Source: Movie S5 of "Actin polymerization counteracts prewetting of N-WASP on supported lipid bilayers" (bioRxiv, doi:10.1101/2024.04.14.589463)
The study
The authors use purified proteins in a cell-free system to study how N-WASP, a member of the actin nucleation pathway, behaves in solution and at membranes, and how actin affects this behaviour.

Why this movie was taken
It follows human N-WASP at a membrane after the protein is added, at three bulk concentrations. There are no cells, and no actin is listed for this movie. His-tagged N-WASP (10% labelled with a 488 dye, green; brighter means more N-WASP) is added over a lipid bilayer containing 1% Ni-NTA lipid, which binds the His tag. The buffer contains 150 mM KCl. Three panels are stacked: 100 nM (top), 250 nM (middle) and 500 nM (bottom). Spinning disk confocal, single plane close to the bilayer. The printed clock runs from 0 to 10 min over 61 frames, about 10 s apart. Scale bar 5 µm. Imaging conditions varied between experiments, so absolute brightness should not be compared between panels.

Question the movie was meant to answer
How do the amount and spatial distribution of N-WASP on the bilayer change over time, and does this depend on bulk concentration?

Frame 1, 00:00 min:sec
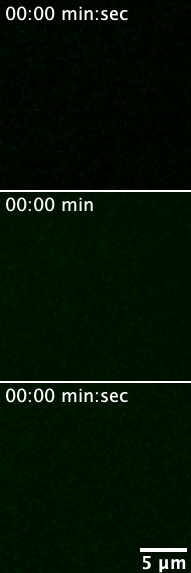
N-WASP relays membrane signals to actin. In cells, its C-terminal VCA region switches on the Arp2/3 complex. The protein is largely autoinhibited until Cdc42 and PIP2 open it, and SH3 adaptors such as Nck bind its proline-rich stretch and cluster it. Here that circuit is reduced to N-WASP and a membrane. The His tag docks on nickel-chelating lipids, so recruitment needs no Cdc42, PIP2 or adaptor, and with no actin listed, filament assembly should not shape the outcome. If the bilayer is fluid, tethered molecules should diffuse in two dimensions and meet far more often than in solution. The experiment therefore asks whether N-WASP simply accumulates as an even layer or whether its own weak, multivalent contacts gather it into clusters, and whether 100, 250 or 500 nM in solution changes this.

At time zero, the bilayers carry little detectable N-WASP. Signal is barely above background at 100 nM and a faint, nearly even haze at 250 and 500 nM, and the close-up at 500 nM shows only noise-like mottling, without distinct clusters. That haze could be the first tethered molecules or protein in solution just above the membrane; one frame cannot separate them, and brightness differences between concentrations are not comparable.

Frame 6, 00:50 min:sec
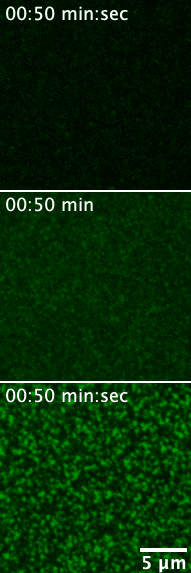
At 500 nM, N-WASP is loading onto the bilayer and, within 50 s, separating into dense and sparse regions. The layer first brightens almost evenly, turns mottled by about 20-30 s, then resolves into submicrometre clusters, some joined into short chains. The gaps brighten too at first, but level off from about 40 s while the clusters keep brightening. Early arrivals thus thicken the whole layer, and later ones end up mainly in clusters, as expected once a sparse layer has reached its limit. Probably, tethering raises the surface density until weak N-WASP-N-WASP contacts hold molecules together, without actin or an adaptor. Many clusters emerging together across the field fits widespread local nucleation or spontaneous (spinodal-like) separation of the whole layer; uneven nickel lipid or small assemblies landing from solution could also contribute.

At 250 nM, N-WASP also accumulates, but as a steadily brightening layer with only fine mottling; at 100 nM it rises to a still faint, even layer. Judged by each bilayer's own course, higher bulk concentration brings earlier clustering, as expected if a critical surface density must be reached. Whether the lower concentrations are merely delayed is still open.

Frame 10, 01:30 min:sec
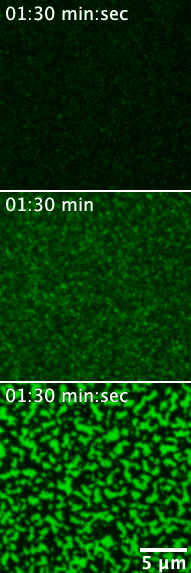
At 500 nM, N-WASP has gone from many small clusters to fewer, larger domains, many of them winding and branched. Neighbouring clusters join and the bridges between them thicken, while small clusters in the gaps disappear and the gaps darken. N-WASP is therefore probably being gathered from the sparse layer as well as from solution, by merging and possibly by molecules leaving small clusters for larger ones. Domain interiors brighten strongly over these 40 s, so the dense layer has probably not yet reached a settled density, although widening beyond the optical blur would also brighten them. They stay elongated over tens of seconds, so joining and growth outpace rounding, as in a viscous or gel-like layer. Winding shapes are typical of spinodal-like separation, but nuclei that touch and relax slowly would look similar.

At 250 nM, the mottling sharpens into small puncta from about 01:10, many of which still shift between frames, so this bilayer was at least partly delayed, which supports a density threshold. At 100 nM, N-WASP remains sparse, with no clear clusters.

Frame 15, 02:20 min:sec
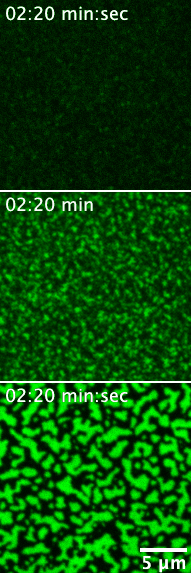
At 500 nM, N-WASP has moved from building domains to thickening and consolidating them, and the remodelling is slowing. Domains widen, fuse with close neighbours and lose small satellites from the gaps mostly before about 02:00. After that they largely hold position and shape, one curling almost closed around a sparse pocket. Their smoother edges suggest line tension with some molecular mobility, yet they do not round up, so the dense layer is probably viscous or partly gelled. Slower arrival as nickel sites fill could also contribute. Domain interiors still brighten, though by less than in the previous interval, so the dense layer may be nearing a settled density.

At 250 nM, N-WASP puncta brighten, begin linking into short chains and stand out from darkening gaps, much as at 500 nM near 00:50. Halving the bulk concentration therefore delays clustering rather than preventing it, consistent with a surface-density threshold. At 100 nM, N-WASP remains sparse and unclustered.

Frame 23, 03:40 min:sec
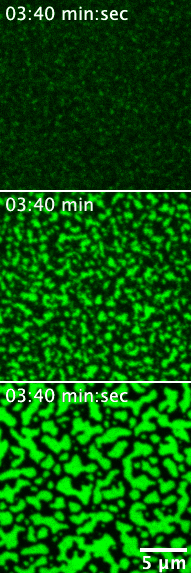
At 250 nM, N-WASP is now passing through the coarsening that the 500 nM bilayer went through in its second minute. Faint puncta join into short, bent chains by about 02:50-03:00, then thicken into fewer, brighter domains while the gaps darken. Sparse N-WASP is thus probably being drawn into the dense regions while more arrives from solution. Larger domains can be followed from about 03:00, whereas the earlier puncta are harder to match between frames, so growing domains probably become less mobile. It reaches the same contrast about 2.3-2.8 times later than 500 nM did, somewhat more than a twofold dilution would give at constant arrival and a fixed threshold, though start times may differ.

At 500 nM, N-WASP domains slowly widen, smooth and occasionally fuse, but most keep their outlines, and satellites persist in some gaps. This fits slow relaxation of a viscous or partly gelled layer. At 100 nM, the N-WASP layer has brightened by about 40% since 02:20. It has formed no clear domains, but its brightest faint specks tend to hold their places, so clustering may be starting at fixed spots.

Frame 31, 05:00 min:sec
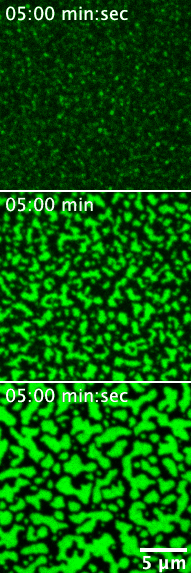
At 250 nM, N-WASP is still coarsening by fusion, though more slowly. Neighbours join and faint clusters disappear as the gaps darken; after about 04:20 most domains can be followed from frame to frame, while some still meet and merge. Not every contact lasts: one thin strand parts by about 04:20, and its free piece then shortens. That suggests line tension acting on a dense layer that can still flow, so a fully set gel is unlikely at this stage. Yet a small ring keeps its sparse centre, so relaxation is slow.

At 100 nM, N-WASP puncta become distinct from about 04:00-04:20, resembling the early puncta at 250 nM in appearance. Most of the brightest stay put from then on, and several brighten where faint specks already stood, so these are real clusters and 100 nM is delayed too. Early puncta at 250 nM shifted more readily, so clusters at 100 nM may start at favoured spots on the bilayer.

At 500 nM, N-WASP domains barely change beyond slight smoothing, and the total signal has almost stopped rising since about 04:20, so net loading has probably levelled off. Neighbours separated by narrow gaps mostly stay unfused, consistent with low domain mobility.

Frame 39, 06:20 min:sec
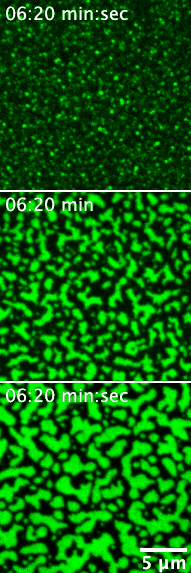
At 250 nM, N-WASP domains continue to fuse. One domain grows a neck to its neighbour by about 05:30-05:40, and that neighbour joins a third by about 06:10, leaving a branched domain. The bridges widen after contact, and the small ring's sparse centre shrinks without closing. N-WASP in the dense layer can therefore still rearrange, probably driven by line tension, but too slowly to round up branched shapes within a minute. Faint clusters in the gaps also dwindle, which would fit absorption by larger domains or loss of their molecules to them. The total signal is now nearly steady while fusion goes on, so the pattern is remodelling protein already on the bilayer more than adding new protein.

At 100 nM, N-WASP puncta become brighter and more distinct across the bilayer, and nearly all of the brightest hold their places, which strengthens the case that clustering here is delayed rather than absent. They gain brightness without clearly widening, and the gaps hardly brighten, so arriving protein goes mainly into puncta. Some close pairs merge or blur together, but chains do not form, probably because surface density is still low.

At 500 nM, N-WASP domains keep their outlines apart from slight smoothing, consistent with slow relaxation.

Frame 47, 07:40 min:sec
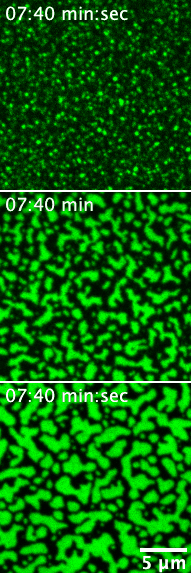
At 100 nM, N-WASP is still accumulating and clustering: puncta brighten and more become distinct across the bilayer. Nearly all of the brightest stay at the same spots through the interval, so they are lasting clusters, growing where they sit. A few more close neighbours merge, but the puncta still do not link into the chains seen at higher concentrations, probably because the bilayer has not gathered enough protein to bring growing clusters into contact.

At 250 nM, N-WASP domains are still fusing, though less often. By about 07:00 several bent domains have joined end to end into one long winding domain, and by 07:40 another pair is linked by a neck. Most other branched outlines persist, and the small ring stays closed around its sparse centre. Fusion where neighbours already lie close, with little rounding afterwards, fits a dense layer that flows slowly under line tension.

At 500 nM, N-WASP domains are nearly static: a narrow cleft, close gaps and small satellites all persist. This fits very slow relaxation, but shape alone cannot tell whether molecules inside have stopped moving.

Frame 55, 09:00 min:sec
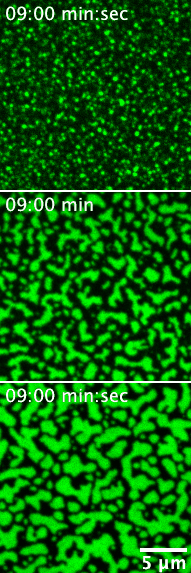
At 100 nM, N-WASP clusters hold the same positions throughout these 80 s and keep brightening. Such stationary puncta would rarely meet by drifting, so they probably grow by capturing molecules from the sparse layer or from solution, and touch only when close together. A handful of close neighbours do seem to join, though at this size the optics cannot separate fusion from two puncta growing into contact. Because these puncta are small yet stay put, domain size alone probably does not set mobility, as I suggested at 03:40; many nickel tethers per cluster, internal stiffening or pinning at bilayer defects could also hold them.

At 250 nM, fusion has almost ceased and N-WASP domains keep nearly all their branches. The clearest change is local: the small ring, closed until about 08:00, opens on one side by about 08:40-08:50, so its sparse centre joins the surrounding gap and leaves a hook. A dense layer that still flows under line tension could do this, as could local loss of molecules. At 500 nM, the narrow cleft and satellites persist. Both patterns are now close to arrested, while 100 nM is still at an earlier stage.

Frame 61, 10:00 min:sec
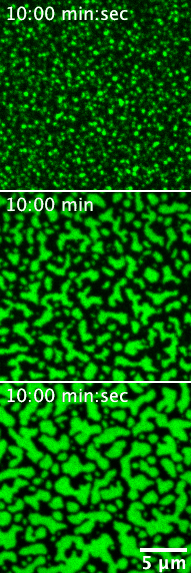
At 250 and 500 nM, N-WASP domains have almost stopped rearranging: the branches, the narrow cleft and the small satellites all last through this final minute. The exception is the 250 nM hook, whose slit fills until only a shallow notch remains by 10:00, so at least small, sharply curved features can still relax. Small satellites surviving beside large domains suggest that transfer of molecules through the sparse layer is now very slow, just as the unrounded branches suggest slow flow within domains. Shape still cannot show whether molecules inside the domains are moving; photobleaching recovery would test that.

At 100 nM, N-WASP stays mostly as separate puncta, fixed in place and still brightening slightly. Close pairs seldom join now, and no general linking has followed.

Concentration does more than set the delay: the 250 nM pattern has slowed while covering about 37% of its bilayer, in narrower domains, against about 50% at 500 nM. Total signal has stopped rising at both, with a slight late dimming that bleaching could explain. Probably, total bound N-WASP sets how much dense layer forms, and slow relaxation then preserves the pattern. Whether 100 nM would eventually form a network remains open.

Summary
N-WASP normally links Cdc42, PIP2 and SH3 adaptors to Arp2/3-driven actin assembly. Here His-tag binding to nickel lipid replaces its usual recruitment, and no actin is listed, so clustering probably reflects weak N-WASP–N-WASP contacts concentrated on a membrane. All three bilayers start nearly even and faint. At 500 nM, the sparse layer stops thickening at about 00:40; N-WASP forms clusters by 00:50, winding domains by 01:30, and mainly smooths and widens these after about 02:00. At 250 nM, puncta appear from about 01:10 and chains by 02:50-03:00. Domains keep fusing, less and less often, until about 07:40; a small ring then opens into a hook by about 08:50, and its slit fills by 10:00. At 100 nM, puncta become distinct from about 04:00-04:20 and brighten in place, with some close pairs merging but no general linking. Loading, clustering and coarsening follow a similar early order, consistent with a surface-density threshold, before slow relaxation nearly freezes the 250 and 500 nM patterns.

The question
N-WASP on the bilayer first increases at every concentration and changes from a nearly even layer to dense regions separated by sparse gaps. Total signal levels off by about 04:20 at 500 nM and 05:00 at 250 nM, and is still rising slowly at 100 nM at the end. Both timing and pattern depend on bulk concentration. At 01:30, 500 nM has winding domains, 250 nM fine puncta and 100 nM no clear clusters; at 05:00, 250 nM has domains while 100 nM has puncta; at 10:00, dense regions cover about 50% of the bilayer at 500 nM and 37% in narrower domains at 250 nM, while 100 nM has puncta. The movie answers the spatial part clearly. It answers the amount only partly: each time course is visible, but brightness cannot be compared between panels, bleaching could hide slow late loading, and 100 nM has not reached an endpoint.

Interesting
First, branched domains and small satellites persist from 07:40 to 10:00, while one small ring can still open and fill. The dense layer may be very viscous or gelling; slowing is clear, its cause is not. In bilayer clusters of phospho-nephrin, Nck and N-WASP, molecules exchange within tens to hundreds of seconds although clusters last for hours (PMC4238058), so a static outline need not mean static molecules. Photobleaching recovery at early and late times would test this.

Second, equal contrast is reached about 2.3-2.8 times later at 250 than at 500 nM, and about twice as late again at 100 nM. Over the whole fivefold dilution the delay is about fivefold, close to what steady arrival up to a fixed surface density would give. I am moderately unsure, because start times may differ. Such condensation on a surface below the bulk threshold is called prewetting (PMC11324514); the movie cannot show where the bulk threshold lies. Calibrated surface density over finer dilutions, with a non-clustering His-tagged protein as control, would test it.

Third, 100 nM puncta stay put from their first appearance, and faint brighter spots in the first minutes already partly predict where they will stand. Early puncta at 250 nM shift more. Defects or nickel-rich spots in the bilayer may seed or pin clusters when density is low; the stability is clear, the cause is a guess. In the same study's movie of the C. elegans homologue at 100 nM, puncta stay mostly separate even at 20 min, so low density may simply not produce a network. Tracking labelled lipid and single molecules, and recording for longer, would help separate these.

